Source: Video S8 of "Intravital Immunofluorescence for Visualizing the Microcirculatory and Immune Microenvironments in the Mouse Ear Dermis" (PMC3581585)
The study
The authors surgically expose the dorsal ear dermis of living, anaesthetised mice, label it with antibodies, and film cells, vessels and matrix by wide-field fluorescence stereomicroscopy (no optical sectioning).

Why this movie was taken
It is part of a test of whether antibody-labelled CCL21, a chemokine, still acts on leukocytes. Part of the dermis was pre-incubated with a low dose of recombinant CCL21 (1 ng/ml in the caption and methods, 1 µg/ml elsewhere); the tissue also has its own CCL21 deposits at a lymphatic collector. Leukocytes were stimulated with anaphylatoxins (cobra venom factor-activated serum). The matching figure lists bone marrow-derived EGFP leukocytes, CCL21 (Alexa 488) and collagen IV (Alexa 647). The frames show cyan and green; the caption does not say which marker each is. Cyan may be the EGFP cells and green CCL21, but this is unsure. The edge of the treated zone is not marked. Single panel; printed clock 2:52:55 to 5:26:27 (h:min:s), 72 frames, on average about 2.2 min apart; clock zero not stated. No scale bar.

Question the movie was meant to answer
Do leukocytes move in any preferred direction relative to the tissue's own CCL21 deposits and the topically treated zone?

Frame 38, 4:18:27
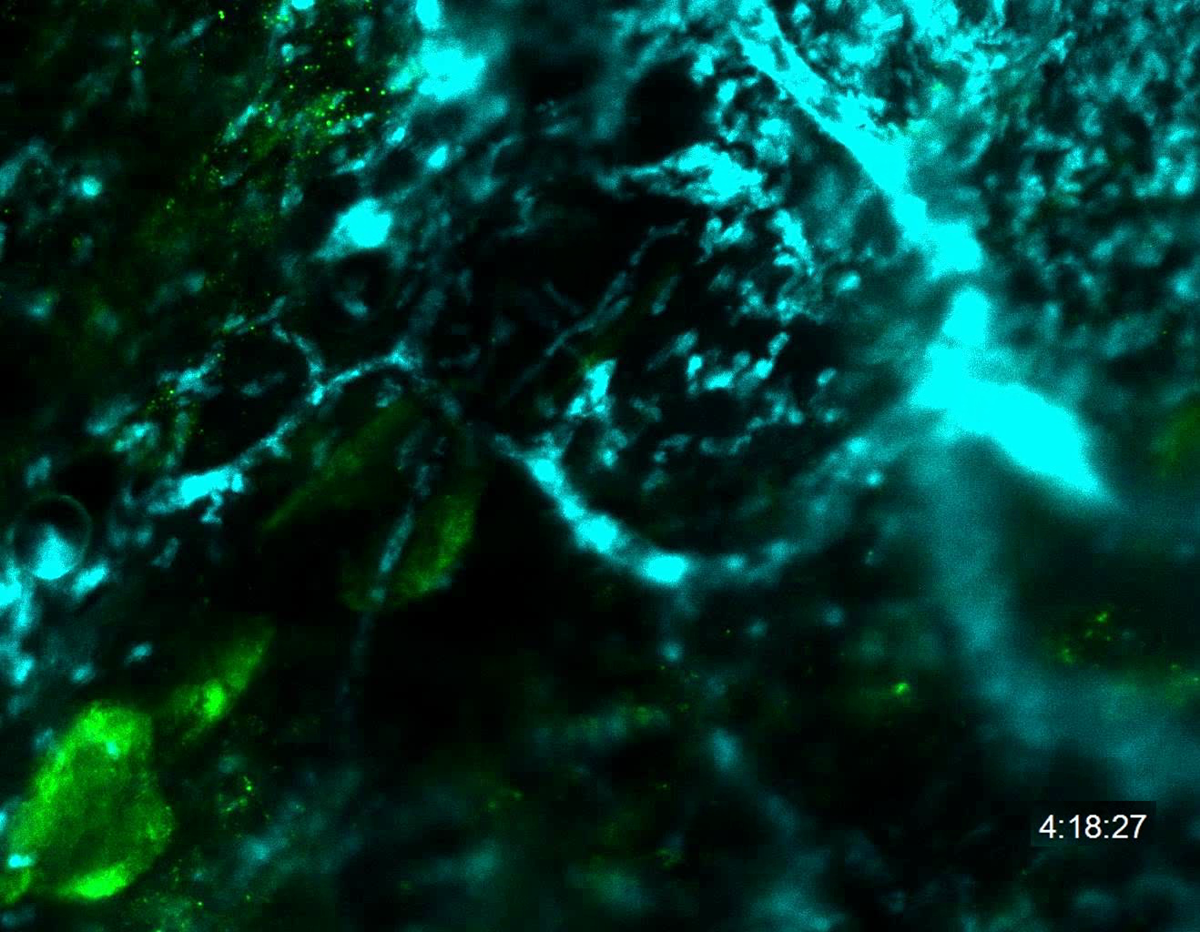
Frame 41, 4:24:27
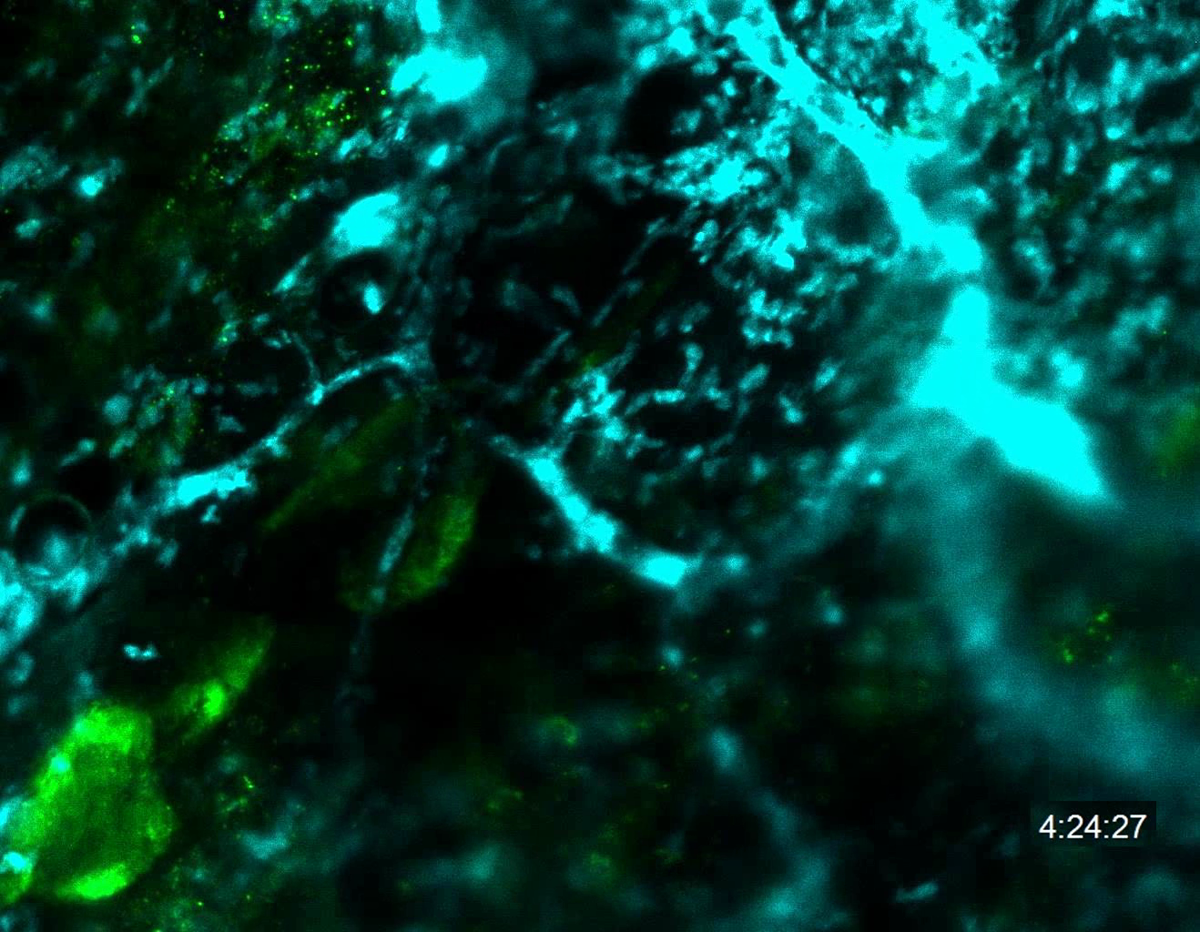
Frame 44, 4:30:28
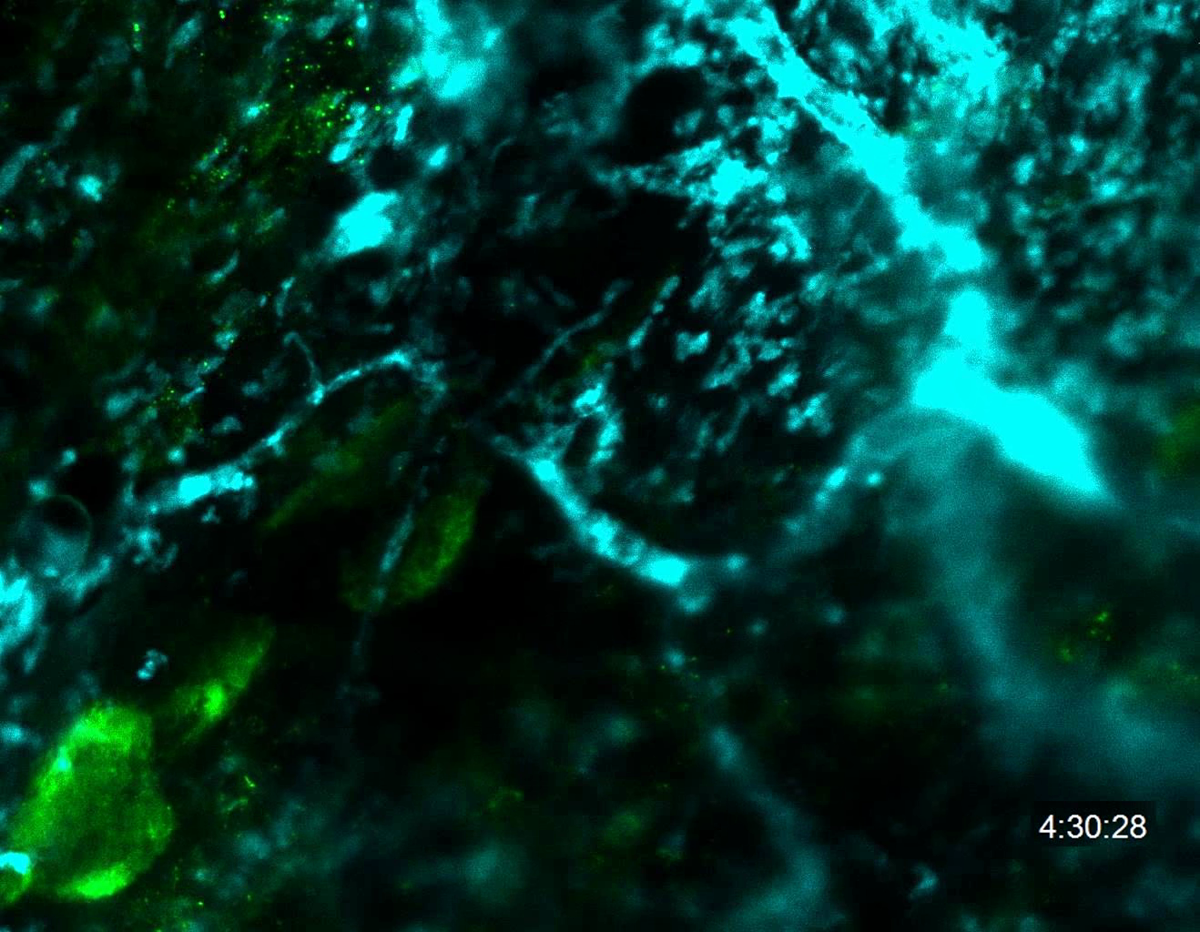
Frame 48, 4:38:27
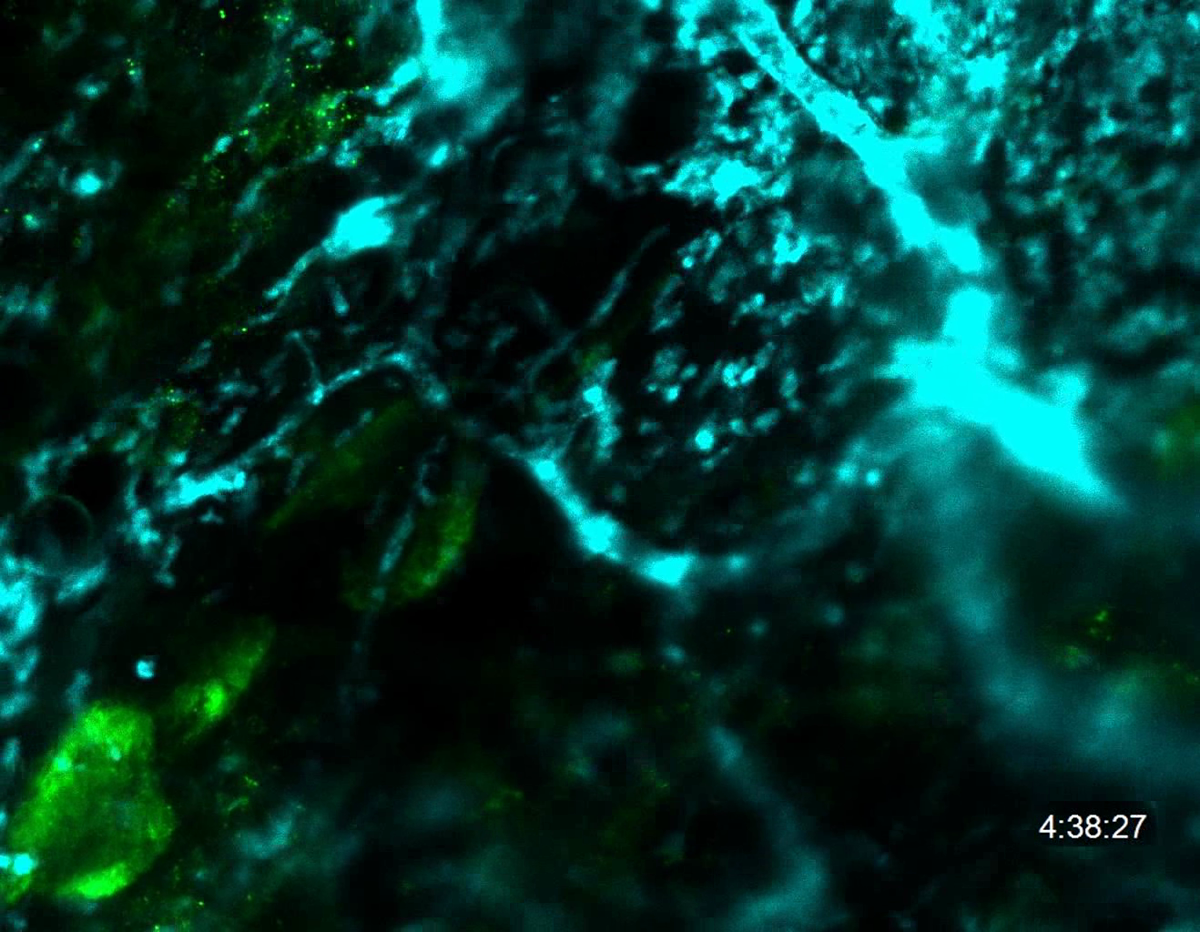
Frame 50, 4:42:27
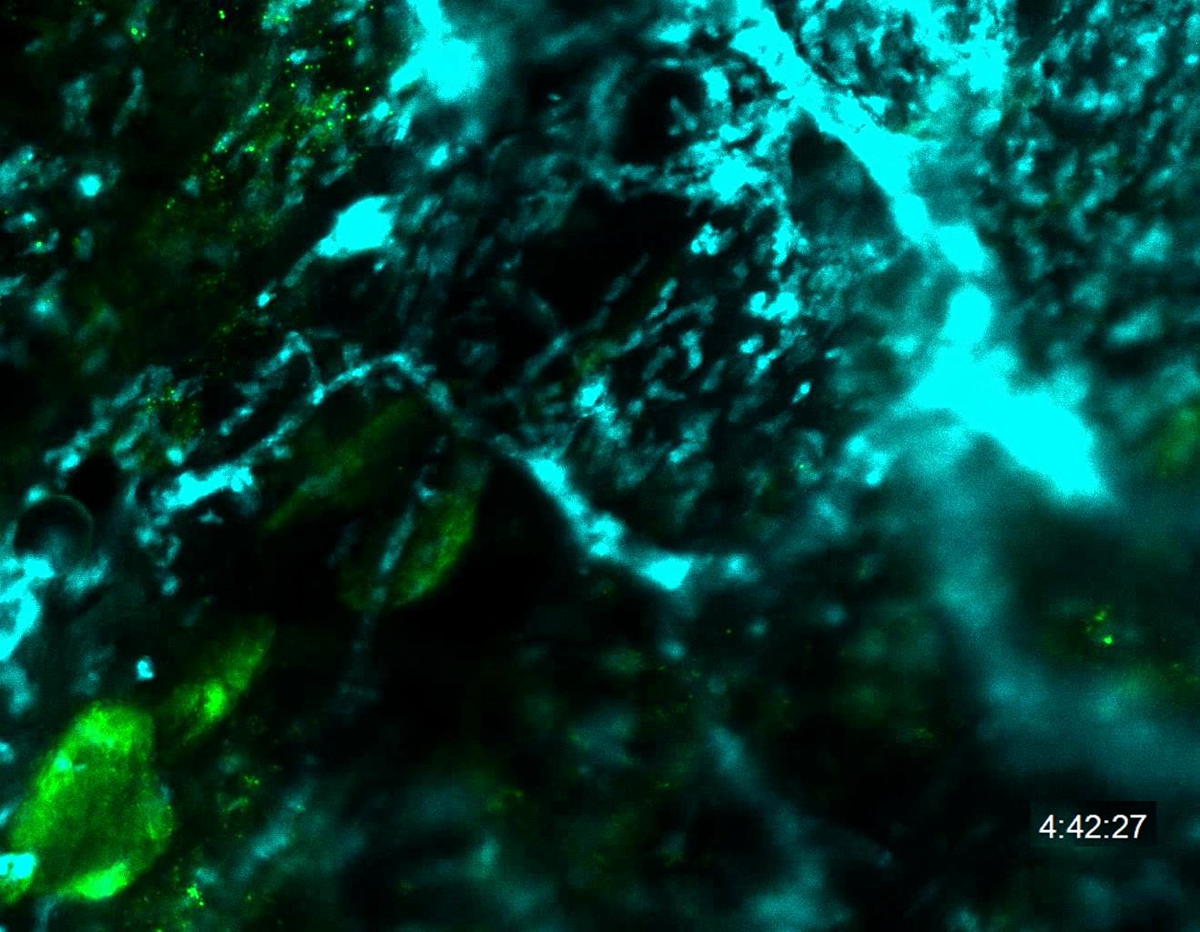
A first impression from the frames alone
Leukocyte gain is greatest on the side rich in presumed CCL21 puncta, so that side may not be a neutral control. With focus steadier after 4:18:27, leukocyte signal rises about 2.3-fold round the sac and 1.8-fold elsewhere on that side, against about 20% in the gap (figures from the earlier summary). The notes used the 1.8-fold gain as evidence for non-specific spreading. However, the frames show a dense field of small fixed puncta in the presumed CCL21 channel on that side. Inference: if these are topically bound or endogenous CCL21, the comparison tissue is itself chemokine-bearing and a weak preference could be hidden. A gradient of spreading from vessels, or local supply, could give the same pattern.

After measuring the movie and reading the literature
Leukocyte gain near chemokine specks reflects position and baseline
In one living mouse ear, immune cells rose proportionally most on a side carrying specks of chemokine label, but that side started emptier and filled hardest at the frame's left edge; away from the edge, a small effect of the specks is neither shown nor excluded.

The untested part comes first. No isotype control, receptor-deficient cells or edge tracer exists for this field, so neither the identity of the specks nor any cause can be settled. This is one field in one movie. 

Seen: Fig 5e labels green as CCL21 and cyan as leukocytes. Specks are genuine: 82-98% of 139 stay in place against 45-52% by chance, and they are truly scarce in the gap, since stamped specks are recovered there. From frames 38-43 to 67-72 cyan rises 1.17-fold in the gap, 1.57-fold upper left and 2.2-fold over the sac, with steady focus. Rises above 1.2-fold occur in 65 of 93 upper-left tiles and 28 of 50 gap tiles. 

But the regions start unequal, at 19 and 53 grey levels, and rise by similar absolute amounts, 11 and 9. The gap filled earlier. At matched mid baselines the gap gains as much as the upper left (1.65 against 1.33; 1.67 against 1.67), and the strip at the left edge gains 1.99-fold against 1.36 inside. Position and baseline therefore account for much of the contrast. They do not account for all: at the lowest baseline upper left gains 2.33-fold and lower-middle 1.27. 

Do the specks themselves predict gain? Whole-field, weakly: 0.14-0.19 after distance, baseline and position, and high-speck tiles lead in 4 of 4 baseline bins without position control. Yet the link is absent within the upper-left side (0.02), in initially sparse tiles (0.01) and with an independent speck map (0.06). Away from the edge, speck-rich and speck-poor tissue gain 1.40 and 1.24, overlapping; my earlier statement that speck-poor tissue gains more is withdrawn. A 20% effect would be just detectable. Of three other movies opened, none gives a robust link. 

The paper already treats CCL21-bearing tissue as the target and calls the low topical dose undetectable. Fig 4 shows scattered endogenous patches. If panels d and e share an orientation, the specks lie on the treated side and the sac on the untreated side, so the reader's comparison mixes both. Interstitial CCL21 in ear dermis is also known (PMC7946817). 

Verdict: the caution about a non-neutral control is sound but follows from the paper. That specks draw the extra leukocytes is not shown, and a small effect is not excluded.

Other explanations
(1) Weak true attraction or retention at CCL21-bearing tissue, ~22%. For: points a-c above; sac away from edge still x1.66 (10 of 12 tiles above 1.2x). Against: null in the three restricted tests; the sac overlaps the edge, and without optical sectioning cells over it may lie above or below. 
(2) Puncta are topically bound CCL21: open. The movie rotated and mirrored matches Fig 5e. If panel e keeps panel d's orientation, the treated edge crosses near movie y~440 (hand estimate), with upper-left puncta, gap and trunk on the treated side and sac on the untreated side. Against: the paper calls low-dose deposition undetectable, and untreated dermis carries scattered CCL21 patches in Fig 4 and puncta in S12. 
(3) Non-specific antibody or autofluorescence: open; Fc blocking was used, but I found no isotype control. Green clusters that come and go may be label on mobile cells (inference). 
(4) Focus or splice artefact within frames 38-72: unlikely. 
(5) Ceiling in the gap: minor, 1.3-1.4% saturated.

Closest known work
PMC3581585 (source, opened): nearest. Same movie, same claim that cells enter intrinsic CCL21; Fig 4 shows endogenous patches. Not there: puncta as a possible confound, or gain by puncta, baseline and position. 
PMC7946817 (opened in passages): ear dermis has interstitial CCL21 decaying from lymphatics and extracellular deposits. Differs: dendritic cells, no anaphylatoxin, no topical dose. 
PMC11294460, PMC12839967 (not opened; abstracts only): lymphatic CCL21 guiding dendritic cells. 
Left as new: only a methodological check on this one field, with no established effect of puncta.

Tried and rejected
Withdrawn: 'puncta-poor part gains more', which depends on the left edge. Optical-flow script returned nothing. Patch cross-correlation is biased by bright neighbours. The time-antisymmetric version (arbitrary units, ratio to sem) gave gap (-52, +49; sem 18, 19) and upper-left puncta-poor (+45, -50; sem 19, 17), near 2.5-3 sem, but nothing in the puncta-rich patch or sac ring; it is unvalidated, so I claim no direction. The gap sign (left and down) would agree with the paper's arrowheads; the upper-left sign (right and up) would not. First regression script failed on syntax. S7 could not serve as a positive control, since visible clustering gave no significant link. Toroidal-shift nulls are approximate and the many tests are uncorrected.

